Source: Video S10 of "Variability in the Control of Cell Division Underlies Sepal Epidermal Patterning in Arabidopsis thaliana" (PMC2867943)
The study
The authors ask how cells of very different sizes arise in the outer epidermis of the sepal, the green leaf-like outermost floral organ. They image living sepals repeatedly, follow individual cells and their progeny, and compare wild type with plants in which cell cycle inhibitors are altered. They also build computer models.

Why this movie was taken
It is one of three movies of pATML1::KRP1 plants, in which the cell cycle inhibitor KRP1 is moderately overexpressed in the epidermis. It shows one young sepal (primordium) imaged by confocal microscopy every 6 h for 72 h (13 frames), as 3D volume renderings with neighbouring flowers cropped away. Epidermal nuclei (pATML1::H2B-mYFP) are gold; cell walls, stained with propidium iodide, are green. Coloured dots were added by hand: a cell and all its progeny carry the same colour. Nuclear size is used as a guide to DNA content. No clock or scale bar is printed.

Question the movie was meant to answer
With extra KRP1, which epidermal cells divide and when, and how do cell and nuclear sizes change as the sepal grows?

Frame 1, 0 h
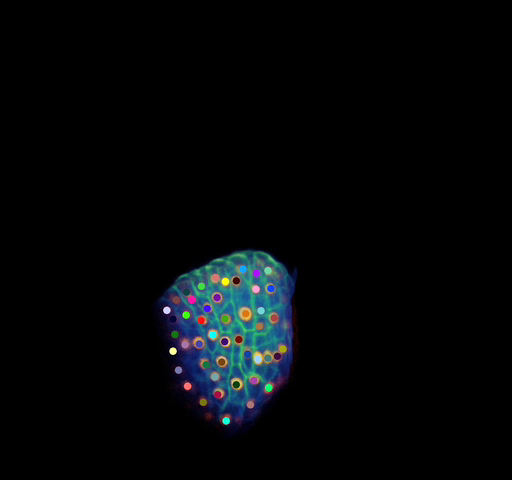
The outer epidermis of a sepal is a single cell layer whose cells remain joined by shared walls, so each cell must grow with its neighbours. A cell can divide after copying its DNA, or skip mitosis and keep copying it (endoreduplication), which enlarges the nucleus and usually accompanies cell enlargement. In wild-type sepals, early entry into endoreduplication produces giant cells, while neighbours that go on dividing stay small. KRP1 inhibits cyclin-dependent kinases. In other work, moderate KRP levels block mitosis but still permit endoreduplication, whereas high levels inhibit both. Here the ATML1 promoter drives extra KRP1 in the epidermis, testing whether cells stop dividing and whether they still grow.

The primordium is still small, with a few dozen tracked founder cells, each carrying its own lineage dot. Propidium iodide outlines cells that already differ in size, many of them elongated toward the tip in the central region. H2B-mYFP shows that nuclei differ too: one in the upper-middle blade is clearly larger than most, so that cell has probably begun endoreduplication, although a G2 nucleus could also look enlarged. The dots cover much of each nucleus, and one frame cannot show which cells are still cycling.

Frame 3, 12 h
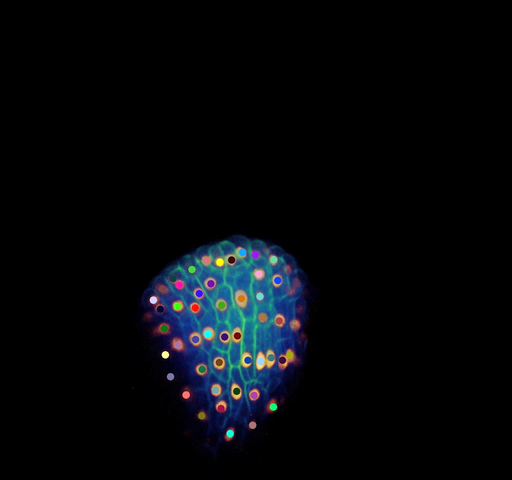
The epidermis is growing without visible division, as expected if extra KRP1 holds cells back from mitosis while leaving growth intact. Every tracked founder still carries a single nucleus under a single dot, with no paired daughters. Among a few dozen unsynchronized, actively cycling cells, some divisions would be likely in 12 h, though this remains a short window. The extra nuclei at one margin are untracked cells that were probably turned into view.

The blade is roughly a fifth longer and wider, so the existing cells must be expanding. In the central region they lengthen mainly along the base-to-tip axis, their shared walls extending together as turgor stretches walls that are probably being loosened and rebuilt. H2B-mYFP shows larger, more oval nuclei in several cells. The large upper-middle nucleus has grown further with no sign of mitosis, which strengthens the case for endoreduplication there, although a long G2 is not excluded and elongation alone does not measure DNA content.

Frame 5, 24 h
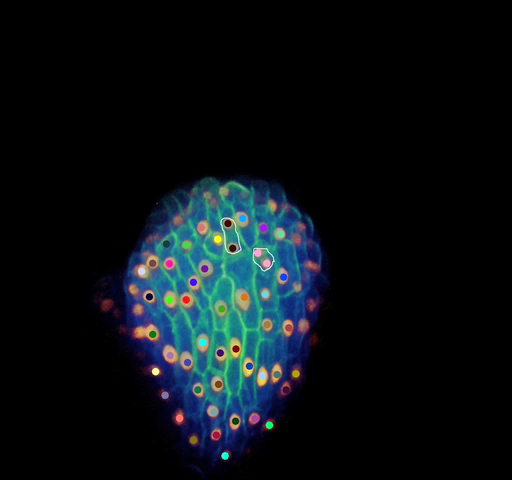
Two cells have now divided, so extra KRP1 restricts mitosis in this epidermis without abolishing it. Both are near the tip. Each still had one nucleus at 18 h and has two same-lineage nuclei by 24 h, one pair spaced along the base-to-tip axis, the other close together and oblique. Their small daughter nuclei fit a replicated genome being split by mitosis. These cells probably still reached the CDK activity needed for mitosis, through less KRP1 or more cyclin, but neither is measured here.

The other tracked founders, more than forty, remain undivided while the blade grows. Cells in the middle and base lengthen and their lineage dots spread apart; the larger spread near the tip is partly the tip turning into view. H2B-mYFP shows nuclei enlarging in several undivided cells, most clearly the large upper-middle one. A full day without mitosis there favours endoreduplication over a long G2, though nuclear size alone cannot settle it.

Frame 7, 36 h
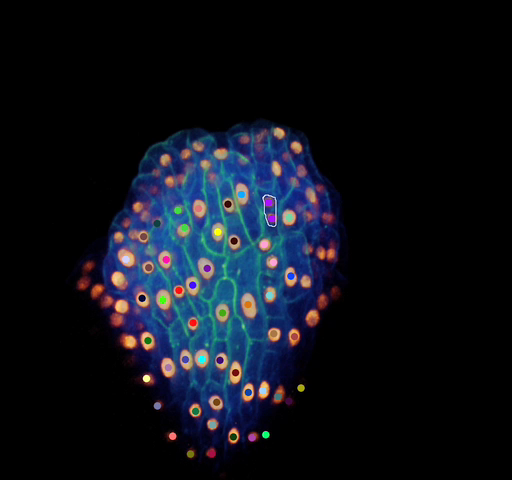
Four more cells have divided, so mitosis continues sparsely under extra KRP1: three had separated their nuclei by 30 h, and a fourth near the tip by 36 h. Six of the more than forty tracked founders have now divided, all in the upper half or middle of the blade, with none visible at the base. The new daughters lie mainly along the base-to-tip axis, so their dividing walls are probably transverse. The mid-blade divider had a nucleus about as large as those of some undivided neighbours at 24 h, then split into two smaller ones. Moderate enlargement can therefore be G2.

The first two daughter pairs have not divided again, yet their H2B-mYFP nuclei have enlarged, consistent with recovery after mitosis and perhaps new DNA replication. The large upper-middle nucleus has grown longer through 36 h without mitosis, further favouring endoreduplication. Nuclei also spread apart in the undivided central region, so cell expansion still accounts for most blade growth there.

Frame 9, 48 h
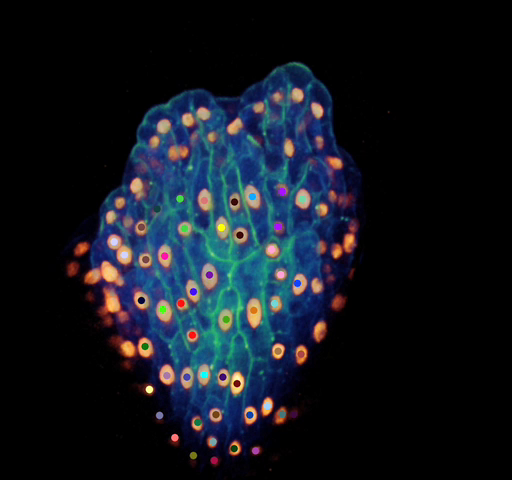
Mitosis remains rare, and growth continues mostly without it: only one more tracked cell has divided, at the side margin level with the upper blade. Its large nucleus had become two closely spaced same-lineage nuclei by 42 h, and these had moved apart by 48 h. Its size before splitting again warns that an enlarged nucleus can be in G2. Seven founders have now divided, but one division after four in the previous interval is too few to establish a slowdown.

None of the visible daughters has divided again. The upper pair born by 36 h separated quickly at first, probably as each nucleus moved toward the middle of its new cell while the cells grew.

The large upper-middle nucleus has lengthened by roughly a further 15% without mitosis, consistent with continuing endoreduplication. Nuclei in the undivided centre spread about 10% farther apart along the blade, so cells there are still expanding; near the base their spacing shows no consistent change. The tip's larger advance probably combines growth with turning into view, and its untracked, overlapping nuclei could hide divisions.

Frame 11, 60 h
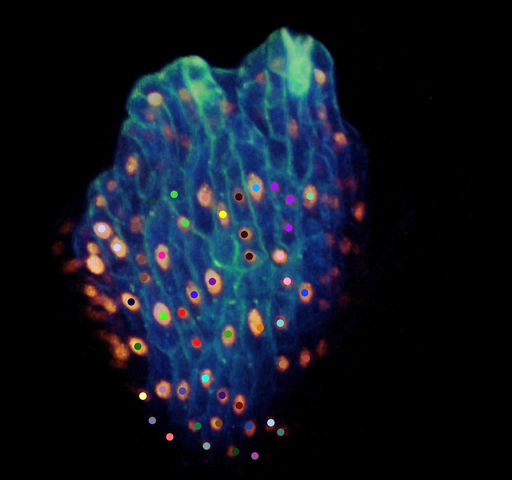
Division has resumed within lineages that had already divided, so here extra KRP1 has not permanently ended cycling in these cells. By 54 h, one daughter in each of three lineages had divided again, two in the upper or middle blade and one toward the side, leaving three cells per lineage. These daughters waited at least 12 h after their own birth. Their sisters have not followed, so siblings can differ in timing or fate. No new founder visibly divided; why cycling persists in so few lineages is unknown, but low KRP1 or high cyclin is possible.

The undivided cells of the central and upper blade keep expanding: their nuclei spread roughly 15% farther apart lengthwise, while those toward the base barely spread, partly because the base is turning away. Nuclear enlargement is no longer consistent. Some large nuclei look up to a tenth bigger and others smaller, including the upper-middle one, so further endoreduplication is possible but not shown here.

By 60 h propidium iodide fills a cell in the taller tip lobe instead of only outlining its wall, so its membrane has probably failed, perhaps through damage from repeated staining and imaging. The other lobe carries a fainter, patchy haze, which could be dye held at the surface.

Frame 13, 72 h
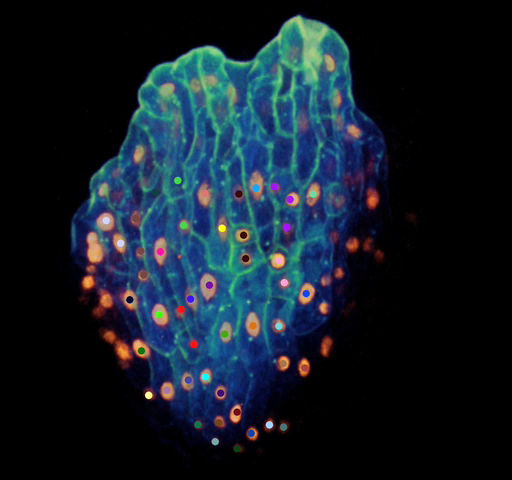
One more founder, at the base, is tracked as two same-lineage cells by 66 h, aligned along the base-to-tip axis, which would make eight divided founders. H2B-mYFP is too dim there to show the two nuclei, and at 72 h only one of the cells is followed as the base turns away, so this division is less certain than the others and more could be missed. No other tracked cell visibly divides.

Daughters now differ from their sisters. The middle cell in two of the lineages that divided twice has a rounder, brighter H2B-mYFP nucleus, and so has one daughter in an upper-blade lineage that divided only once, where a curved wall sets it off from its sister. Small cells with such nuclei may be stomatal precursors, whose programme sustains divisions elsewhere. Near the margin, an untracked rounded cell seems to hold paired nuclei, perhaps young guard cells. Neither identity is marked.

Large undivided nuclei persist without mitosis but do not enlarge; the upper-middle one even looks about a tenth shorter. Mid-blade spacing barely changes too, so growth there has slowed or is foreshortened. One cell in the taller tip lobe is still filled with propidium iodide, as expected if it has lost its membrane, while elsewhere near the tip the dye outlines walls.

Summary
Each epidermal cell can divide after replicating its DNA, or skip mitosis and endoreduplicate, while its walls expand together with its neighbours'. KRP1, which inhibits cyclin-dependent kinases, was expected to favour the second route. No tracked cell divided by 12 h. Two founders near the tip had divided by 24 h, six in the middle and upper blade by 36 h, one more at the margin by 42 h, and one at the base was tracked as two cells by 66 h though its nuclei are too dim to see, making eight of 47. By 54 h, one daughter in each of three lineages had divided again.

Growth did not depend on these divisions. Between undivided cells in the central blade, nuclei ended roughly three times farther apart lengthwise, but only about 1.6 times across, allowing for some turning of the sepal; the spread was fastest from 12 to 24 h and negligible from 60 to 72 h. Many H2B-mYFP nuclei enlarged and elongated, probably through endoreduplication. The large upper-middle nucleus nearly doubled in length by 48 h, mostly before 36 h, and looked somewhat shorter by 72 h.

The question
The movie answers this partly. Division timing is clear for tracked cells in view: sparse mitoses, starting between 18 and 24 h, mostly in the middle and upper blade (24, 36 and 60 h frames). Most founders stay undivided while their cells and nuclei enlarge (compare 0, 36 and 48 h), so extra KRP1 is compatible with growth and does not abolish mitosis. In a wild-type sepal from the same study (Video S2), about 17 of 38 tracked founders had divided by 24 h, against two of 47 here, so division is much rarer with extra KRP1.

Three things remain open. The wild-type sepal was seen from another angle and perhaps at another stage, and pATML1::KRP1 sepals vary, so the size of the reduction is uncertain. Some enlarged nuclei later divided, so size alone cannot separate G2 from endoreduplication. Untracked tip cells and basal cells turning from view could hide divisions.

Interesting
1. Sister cells diverge. Only one daughter divided again in each of three lineages, and some small cells, including one in a lineage that divided only once, had rounder, brighter nuclei by 72 h. Some may be stomatal precursors: in another pATML1::KRP1 sepal (Video S11) a late tracked pair ends as rounded, guard-cell-like cells, and in Video S9 the authors report that both tracked divisions form guard cells. The divergence is fairly clear, the identity here uncertain. Stomatal-lineage reporters such as SPCH or MUTE, followed in the same cells, would test it.

2. Some large nuclei divide, as in the marginal cell by 42 h, whereas others of similar size do not. KRP1 may prolong G2 in some cells, or KRP1 and cyclin levels may differ between cells. I am confident of the divisions, not the cause. Tagged KRP1, a G2/M reporter and calibrated DNA measurements could distinguish these.

3. The tip, smooth at 0 h, has two lobes by 30 h, and the notch between them deepens until about 66 h. The sepal in Video S11 also becomes lobed, late, whereas the tips in wild-type Videos S1 and S2 stay rounded. Yet sepals with extra LGO, another inhibitor that reduces division, appear uniform in shape [PMC10680605]. Uneven growth among few, expanding cells could cause the notch, as could imaging damage or curvature. The shape is clear, the cause speculative. Unimaged siblings and cell-by-cell growth maps on the curved surface would test it.

